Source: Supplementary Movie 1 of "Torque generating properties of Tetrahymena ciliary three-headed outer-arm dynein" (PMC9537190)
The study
The authors purify three-headed outer-arm dynein (OAD, 22S dynein) from Tetrahymena thermophila cilia and examine in vitro, without cells, how it acts on single microtubules made from porcine brain tubulin.

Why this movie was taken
It is an example of the bead assay. A microtubule (Alexa 488-labelled, shown first) is suspended across a 10-µm gap between walls (gray lines); an orange box marks it. A 0.1-µm red fluorescent bead coated with multiple OAD molecules is then shown, at 10 µM ATP. Both signals are displayed in white. A prism splits the image, so the two fields either side of the white dotted line show the same object; solid and open red arrowheads mark the two images of one bead. Averaging the two positions gives x and y; their y difference gives height (z). Bead tracking was every 0.1 s; the movie is stated as 15 s at normal speed. Scale bar 2 µm.

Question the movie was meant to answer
How does the position of an OAD-coated bead behave over time, in three dimensions, relative to the suspended microtubule?

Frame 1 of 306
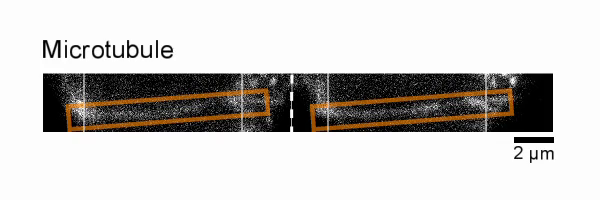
Outer-arm dynein drives sliding between the doublet microtubules of cilia. In the axoneme, each *Tetrahymena* complex is anchored by its tail to one doublet, and its three AAA+ motor heads reach through stalks to the next. ATP binding releases a head from tubulin, and the rebinding and power stroke that accompany hydrolysis and product release pull toward the microtubule minus end.

Here the motor is removed from that lattice. Many dyneins will sit on a 0.1-µm bead and work on a single microtubule of brain tubulin, so no neighbouring doublet or linker restricts their path. Hanging the track between walls leaves its whole circumference open. The bead could therefore advance straight along a protofilament, sidestep and spiral around the track, or diffuse while weakly bound, and its height would help tell these apart. At 10 µM, ATP is probably scarce enough to slow head release and keep the bead attached longer.

At this point only the track is shown. The microtubule appears as a faint, roughly straight band crossing the gap in both prism views, consistent with a filament held near both walls. Its polarity is not marked, and no bead is displayed yet, so motor activity cannot be judged.

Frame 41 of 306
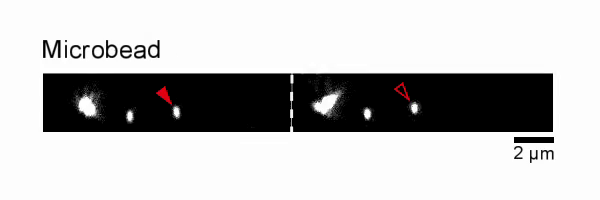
The marked bead is probably held on the suspended microtubule by its dyneins. In both prism views it lies within the band the track occupied, not far from midway between the walls, so the motors are working on free filament. A 0.1-µm bead loose in water would wander most of a micrometre in 0.1 s, and this compact spot is more consistent with a tether, though one frame cannot prove it. With several three-headed OADs on the bead, some heads can probably stay strongly bound, awaiting scarce ATP, while others release and rebind.

A second, unmarked bead lies about 2.3 µm away near the same line and may share the track. The large bright patch by one wall is probably clustered or wall-stuck beads.

The display has switched from track to bead, so no displacement can be measured yet. This frame sets the starting position; direction, sidestepping and height change remain open.

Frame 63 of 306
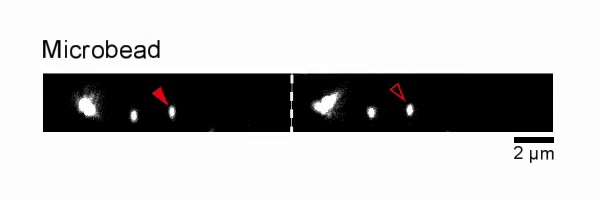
The dyneins on the marked bead are probably hauling it along the microtubule. It advances about 0.2 µm toward the wall with the bright patch, shifting the same way in both prism views with little reversal. If the 15 s spans all 306 frames, this takes about 1 s, or roughly 0.2 µm/s. Outer-arm dyneins at saturating ATP typically move several micrometres per second, so heads here probably wait for scarce ATP. If they walk as expected, the minus end lies ahead.

Flow or stage drift explains this poorly: the patch stays put, and the unmarked bead shifts the opposite way early on and then jitters, probably weakly or flexibly held.

The marked bead's vertical position also shifts in one view but hardly in the other, so its height probably changes gradually as it advances. That would fit sidestepping partway around the track, but the shift is small, and microtubule bending or tether wobble could also produce it. No full turn is established.

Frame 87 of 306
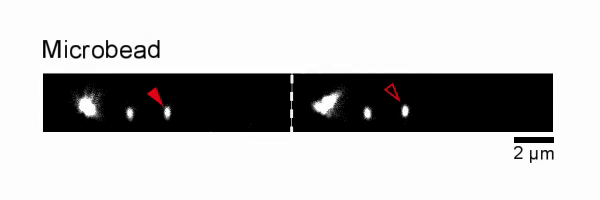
Dyneins on both beads are probably now pulling toward the same microtubule end. The marked bead advances another 0.2 µm or so toward the wall with the bright patch, again near 0.2 µm/s if the 15 s spans all frames, and the unmarked bead ahead moves almost as far, keeping a gap of about 1.9 µm. This supports a shared, polar track and weakens my earlier reading of the unmarked bead as only loosely held. The patch stays still, arguing against whole-field drift. However, the microtubule is not displayed, so wall-attached motors dragging it with both beads aboard remains possible, although the beads' earlier opposite shifts fit that less well.

The unmarked bead's two images shift oppositely across the track, mainly late in the interval, so its height probably changes. The marked bead's images shift slightly the same way, suggesting a small sideways displacement instead. Sidestepping between protofilaments could produce both, as could tether wobble; neither bead completes a visible turn.

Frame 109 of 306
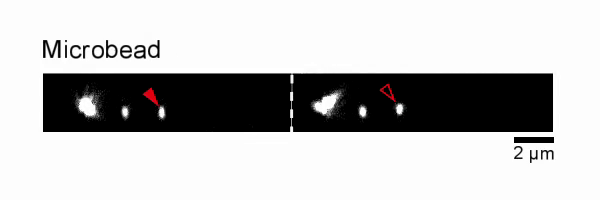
The dyneins keep both beads moving steadily toward the same microtubule end. The marked bead advances nearly 0.3 µm in about a second, a little faster than before, without a visible long pause or reversal. With several motors engaged, one OAD waiting for ATP need not stall the bead. The unmarked bead ahead moves almost as far and stays 1.8-1.9 µm away. That fits two motor teams stepping at similar ATP-limited rates, although a microtubule carrying both beads is still not excluded.

The marked bead's lateral position now drifts in one prism view but barely in the other, so its height probably changes as it advances. The unmarked bead instead shifts about 0.1 µm one way across the track and then back past its start, similarly in both views, which indicates mainly sideways motion. Out-of-step sideways and height changes are what beads at different points around a microtubule could show if OADs sidestep between protofilaments. Tether wobble, or bending or rolling of the track, could contribute, and no complete turn is established.

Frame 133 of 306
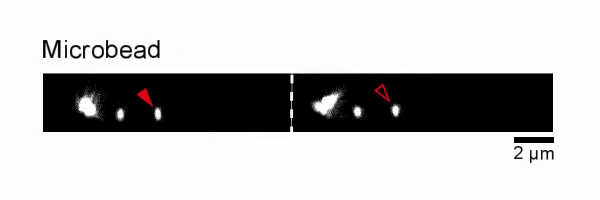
The dyneins on both beads keep pulling toward the same microtubule end, but not at a constant rate. In the first half of the interval each bead creeps only about 0.07-0.08 µm; in the second it covers roughly twice that, without a clear reversal. A team slows when several of its heads are strongly bound and waiting for ATP, so stochastic release and rebinding could explain this. That both beads speed up together could be coincidence, but would also fit a moving track.

The unmarked bead gains slightly more ground (about 0.25 versus 0.19 µm), widening the gap to nearly 1.9 µm. That hints at independent stepping, though the difference is small.

Both beads change height. The unmarked bead's images move apart across the track in the first half and then shift together. The marked bead's images also separate a little further while it creeps, then draw back together by nearly 0.1 µm as it regains speed, before partly parting again. Sidestepping would produce such changes, but the marked bead's lateral and height shifts do not yet follow one another in a regular cycle, so they may still be tether wobble. Neither completes a visible turn.

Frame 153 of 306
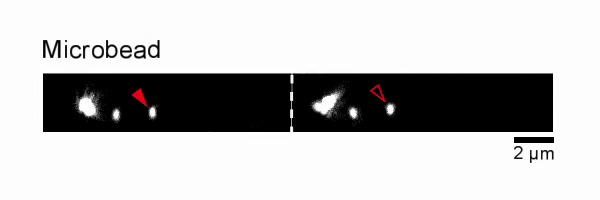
The dyneins on both beads keep pulling toward the same microtubule end, but the two motor teams now look less coupled. The marked bead advances about 0.26 µm in roughly a second and the unmarked bead ahead about 0.2 µm, so the gap narrows slightly, to just over 1.8 µm, after widening in the previous interval. That small reversal favours independent stepping over one microtubule carrying both beads. Both again advance somewhat slowly at first and faster later, so some shared track motion is not excluded.

The marked bead now moves sideways and in height one after the other. It first shifts to one side in both prism views; then its images draw together by more than 0.1 µm, so its height changes; then it swings back about 0.1 µm to the other side, and the images part again. Lateral and height changes that take turns like this are what a path around the microtubule would give, probably as dyneins sidestep between protofilaments. The unmarked bead shifts much less, so bending or displacement of the whole track explains this poorly. Tether swivelling remains possible, and one circuit is not yet complete.

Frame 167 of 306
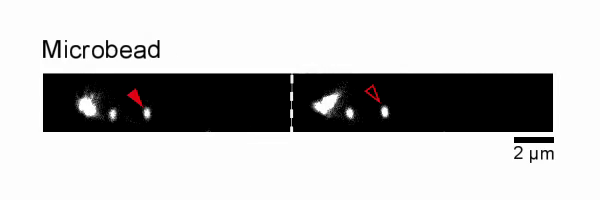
The two dynein teams now behave more independently. The marked bead advances about 0.28 µm in roughly 0.7 s (about 0.4 µm/s, its fastest stretch yet), while the unmarked bead covers only about 0.18 µm. The gap closes to about 1.7 µm, extending the previous narrowing and further weakening the idea that one moving microtubule carries both beads. Chance differences in how many heads are bound and waiting for ATP could make one team slower.

The marked bead now appears to complete its first circuit of the microtubule. Its images reach their widest separation, then it shifts sideways by over 0.1 µm in both prism views, and then the images draw together again. This repeats the order seen in the previous interval and brings the bead back to the same side and height after about 0.45 µm of travel. Its dyneins therefore probably sidestep steadily between protofilaments as they pull. The unmarked bead barely moves sideways, so bending of the whole track explains this poorly. A swivelling tether could mimic a single loop, so whether the pattern repeats is the test.

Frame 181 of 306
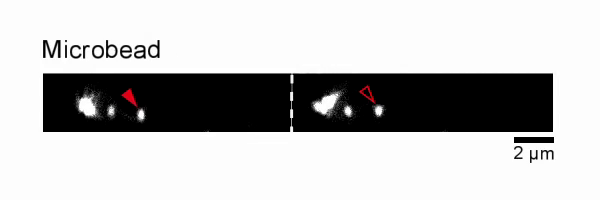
The marked bead's dyneins are outpacing the team ahead. The marked bead advances steadily by about 0.3 µm in roughly 0.7 s (just over 0.4 µm/s), while the unmarked bead manages less than 0.1 µm, so the gap closes from about 1.7 to 1.5 µm. One rigid microtubule carrying both beads passively cannot produce this, so at least one bead is moving relative to the track. The slower team may have more heads waiting for ATP, or some drag from nearby wall material.

The marked bead's images come closest together early in the interval and then move apart by over 0.1 µm, most clearly late, with little net sideways shift. Its height therefore swings from one extreme to the other while it crosses the side opposite its last sideways excursion, so the circuit begun earlier continues in the same sense. Midway through, the unmarked bead moves about 0.1 µm sideways, similarly in both prism views, with little forward progress; sidestepping or tether swivelling could explain that. The two beads do not shift together, which argues against a bending track.

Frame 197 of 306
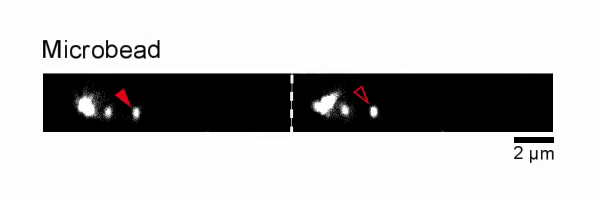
The marked bead's dyneins keep hauling it toward the same end while taking it around the track again. It advances fairly steadily by about 0.25 µm in roughly 0.8 s (about 0.3 µm/s, slower than before). Both images shift sideways first, more in one view, then swing back, more in the other, so the bead moves out and back laterally while its height passes from one extreme to the other. It has now returned to the same side of the microtubule for the third time since about frame 140, always with the height change leading the sideways swing. That makes two complete circuits in one sense, about 0.45 µm apart, which strengthens the case for sidestepping between protofilaments. A tether swivelling at random should not keep one direction.

The unmarked bead hardly advances at first, then jumps late, covering about 0.12 µm in all, with small opposite shifts in the two views that hint at a height change. The gap narrows to about 1.4 µm, again showing that the two motor teams move independently.

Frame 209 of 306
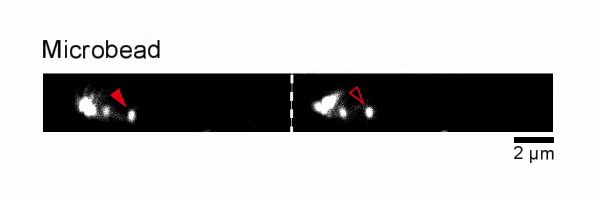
The marked bead's dyneins keep stepping steadily along and around the track while the team ahead moves in fits. The marked bead advances about 0.23 µm in roughly 0.6 s (about 0.4 µm/s). The unmarked bead jumps nearly 0.1 µm at the start and then almost stalls, and the gap shrinks to about 1.3 µm.

The marked bead's two images separate across the track again after converging. One moves about 0.1 µm, mostly in the second half, while the other hardly shifts, so height and sideways position change together. This is the same part of the circuit seen twice before, reached after a further 0.45 µm or so, so the dyneins appear to be carrying the bead into a third turn in the same sense.

The unmarked bead now moves first sideways in both views; then one image swings back past its start while the other stays put, indicating a later height change. The marked bead shows a similar sequence, so both teams may sidestep. For the slower bead, with so little forward progress, tether rotation is equally plausible.

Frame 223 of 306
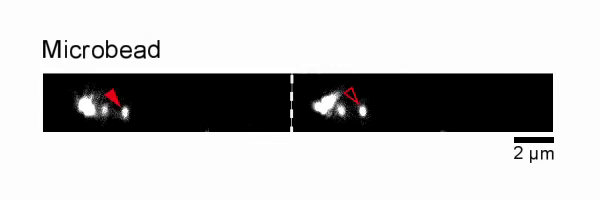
The marked bead's dyneins pull faster and close on the slower team. The bead covers about 0.33 µm in roughly 0.7 s (nearly 0.5 µm/s, the fastest stretch so far), at an even pace. The unmarked bead adds less than 0.1 µm, so the gap falls to just over 1 µm.

The marked bead first completes its sideways excursion; then its images draw together by nearly 0.15 µm and it swings back across the track by about 0.1 µm or more in both prism views. Its height therefore reverses again as it returns. This closes a third full circuit since about frame 140, each taking a little under 0.5 µm of travel and about 1.2 s. Repeated circling by sidestepping dyneins is now the best explanation, because a swivelling tether or a vibrating track should not keep one sense of rotation. The handedness cannot be judged without knowing which separation of the images means up.

The unmarked bead drifts about 0.1 µm in the same lateral direction, so bending of the shared track may contribute to the sideways shift. It does not explain the height cycle.

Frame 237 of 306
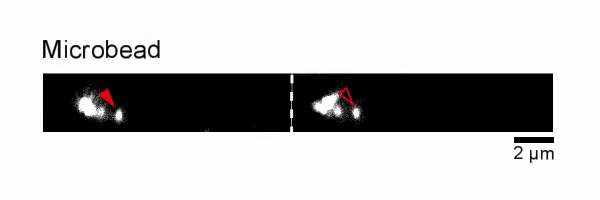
The slower dynein team picks up again while the marked bead's dyneins keep pulling strongly. The marked bead advances about 0.32 µm in roughly 0.7 s (about 0.45 µm/s), at an even pace. The unmarked bead ahead covers nearly 0.2 µm, and the gap shrinks to about 0.9 µm. Its slow spell was therefore temporary, which fits heads waiting for ATP or passing drag better than permanent attachment to the wall material.

The marked bead starts a further turn in the same order as before. Its images first move apart by about 0.1 µm with little sideways shift, so its height changes; then it moves 0.1 µm or more sideways in both prism views, back to the side it had left in the previous interval. Height first and sideways second is what continued sidestepping around the microtubule would give, and this is about the fourth circuit in the same sense. The unmarked bead moves sideways much less, and its overlap with the bright patch makes its height uncertain, so bending of the whole track is not the main cause.

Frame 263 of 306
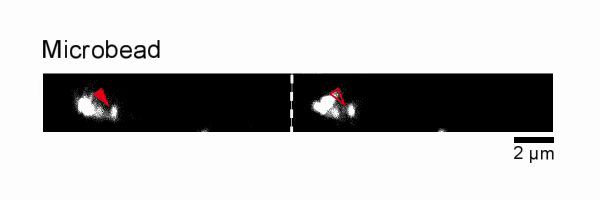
The marked bead's dyneins slow down but do not detach. The bead advances only about 0.1 µm in the first half of the interval and roughly 0.15 µm in the second, or about 0.2 µm/s overall, less than half its recent speed. Chance clustering of heads waiting for ATP could cause this, as could drag or crowding near the wall material. Contact with the bead ahead is less likely, since a gap of about 0.7 µm remains. That bead creeps forward by perhaps 0.1 µm and is now hard to separate from the bright patch, so its height cannot be judged.

The marked bead's circling slows with its advance. In the first half it stays on one side of the track while its images draw together by about 0.05 µm, so its height changes gradually. As it regains speed, it crosses about 0.15 µm to the other side, similarly in both prism views. That is about half a turn in the order seen before, so forward stepping and sidestepping seem to slow together. The glow of the patch makes this part less certain, and local bending near the wall remains possible.

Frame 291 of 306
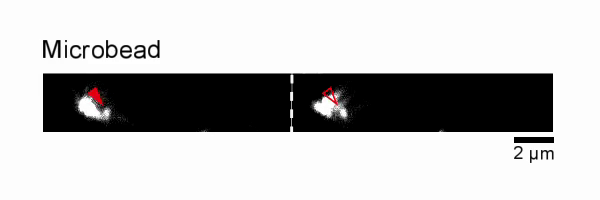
The marked bead's dyneins keep hauling it to the wall material without a visible reversal or detachment. The bead advances about 0.4 µm in roughly 1.4 s (about 0.3 µm/s), at a fairly even pace. It has now gone some 3.5 µm in about 12.5 s, so the motor team stayed engaged throughout. That fits several OADs sharing the load, so that some heads hold while others wait for ATP.

Midway, the bead also jumps about 0.1 µm sideways in both prism views, back toward the side it had left in the previous interval, and its images then draw slightly closer, so its height may change as well. This return fits another half turn around the microtubule, after which the bead has circled about five times since frame 140. However, the jump is abrupt and the patch's light now overlaps the bead, so tether swivelling or local bending near the wall cannot be excluded here.

The slower bead has merged with the bright patch, so its motor team can no longer be followed. The marked bead's glow now touches that patch too, making its position, especially its height, less certain.

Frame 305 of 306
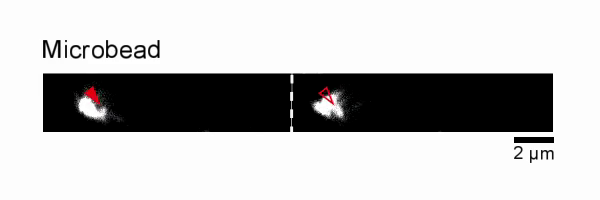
The marked bead's dyneins carry it on into the glow of the wall-side patch without visibly stalling or letting go. The bead advances a further 0.2 µm in about 0.7 s (roughly 0.3 µm/s) and ends blended with the patch in both prism views. Its sideways position hardly changes, but the overlap makes a small height change impossible to judge. Continued progress here suggests that the wall material has not yet blocked the motors, or that the bead only overlaps it in projection.

Over the whole run, the motor team has hauled the bead about 3.7 µm in one direction in some 13 s, averaging a little under 0.3 µm/s. Its lateral and height shifts were irregular for the first 5 s; then they followed each other in a steady cycle as the bead sped up, for about four turns of a little under 0.5 µm each, and probably one more near the wall. The dyneins therefore pull the bead around the microtubule as well as along it. The second bead ahead did not share this cycle, so a bending or rolling track is not the main cause. Handedness stays open, because the frames do not say which image separation means up.

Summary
Outer-arm dynein normally slides neighbouring ciliary doublets. Here, motors on a 0.1-µm bead pull along one suspended microtubule, which is shown only at the start. ATP binding releases a head and rebinding pulls again; at 10 µM ATP, many heads probably stay bound while others step, so the team holds on.

From about 2 s, when the bead appears, to 15 s, the dyneins carry it about 3.7 µm toward one wall, averaging a little under 0.3 µm/s, with no clear reversal or detachment. That end is presumably the minus end, but polarity is unmarked. Speed is about 0.2 µm/s early on, rises to nearly 0.5 µm/s near 10.5-11.5 s, then falls back. As it speeds up, from about frame 134, the bead also begins to circle the microtubule steadily.

A second bead, ahead on probably the same track, keeps a gap of about 1.8-1.9 µm from frame 63 until about 7.5 s. It then lags: the gap falls to 1.5 µm at 9 s and 1.1 µm at 11 s. At least one bead must therefore move along the track. At the end both beads merge with material at the wall.

Lengths use the scale bar. By that bar the drawn walls are 7.9 µm apart, not the stated 10 µm, so all lengths and speeds could be about a quarter too low.

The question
The movie answers most of it. Along the track, the bead advances persistently toward one end (frames 41-305), and the closing gap (frames 153-237) rules out a single rigid microtubule passively carrying both beads.

Across the track and in height, the bead's position cycles. Between frames 134 and 238 its sideways position and its image separation, which reports height, rise and fall in turn, a quarter cycle apart and always in the same order. This gives about four turns in one sense over 1.9 µm, or a little under 0.5 µm and about 1.2 s per turn. The sideways swing is about 0.1 µm to each side or slightly less, roughly what a bead of this size riding on a microtubule should show. The wall-stuck patch, measured the same way, shows no such cycle. Before frame 134 no steady rotation can be seen, and after 238 about one more turn is likely but less certain because of the patch. Handedness is not established, since the sign of height is not given.

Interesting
First, the steady circling starts as the bead speeds up, and slows when it slows. The number of engaged dyneins may set both, or the early bead may have been held by some strongly bound heads that resisted rotation. The timing is clear for this one bead; the cause is a guess. Vary motor density and ATP, and compare pitch with speed.

Second, the turn is far shorter than microtubule supertwist, which is absent for 13 protofilaments and several micrometres for 12 or 14 (PMC4137274), so the dyneins probably sidestep actively. Cytoplasmic dynein beads also circle suspended microtubules, with a pitch near 0.6 µm but in either direction (PMC4137274). Here one bead keeps one sense, and the unmarked bead turns less regularly but, on average, in the same sense. Two beads on one track cannot settle whether OAD is strictly one-handed; many tracks with calibrated height would.

Third, two dynein teams probably sharing one track run at different, changing speeds. This could reflect different numbers of engaged motors, chance ATP waiting, or drag near the wall. The difference is clear, the cause is not. Compare speeds away from walls, and place defined roadblocks to see whether sidestepping lets a team pass.

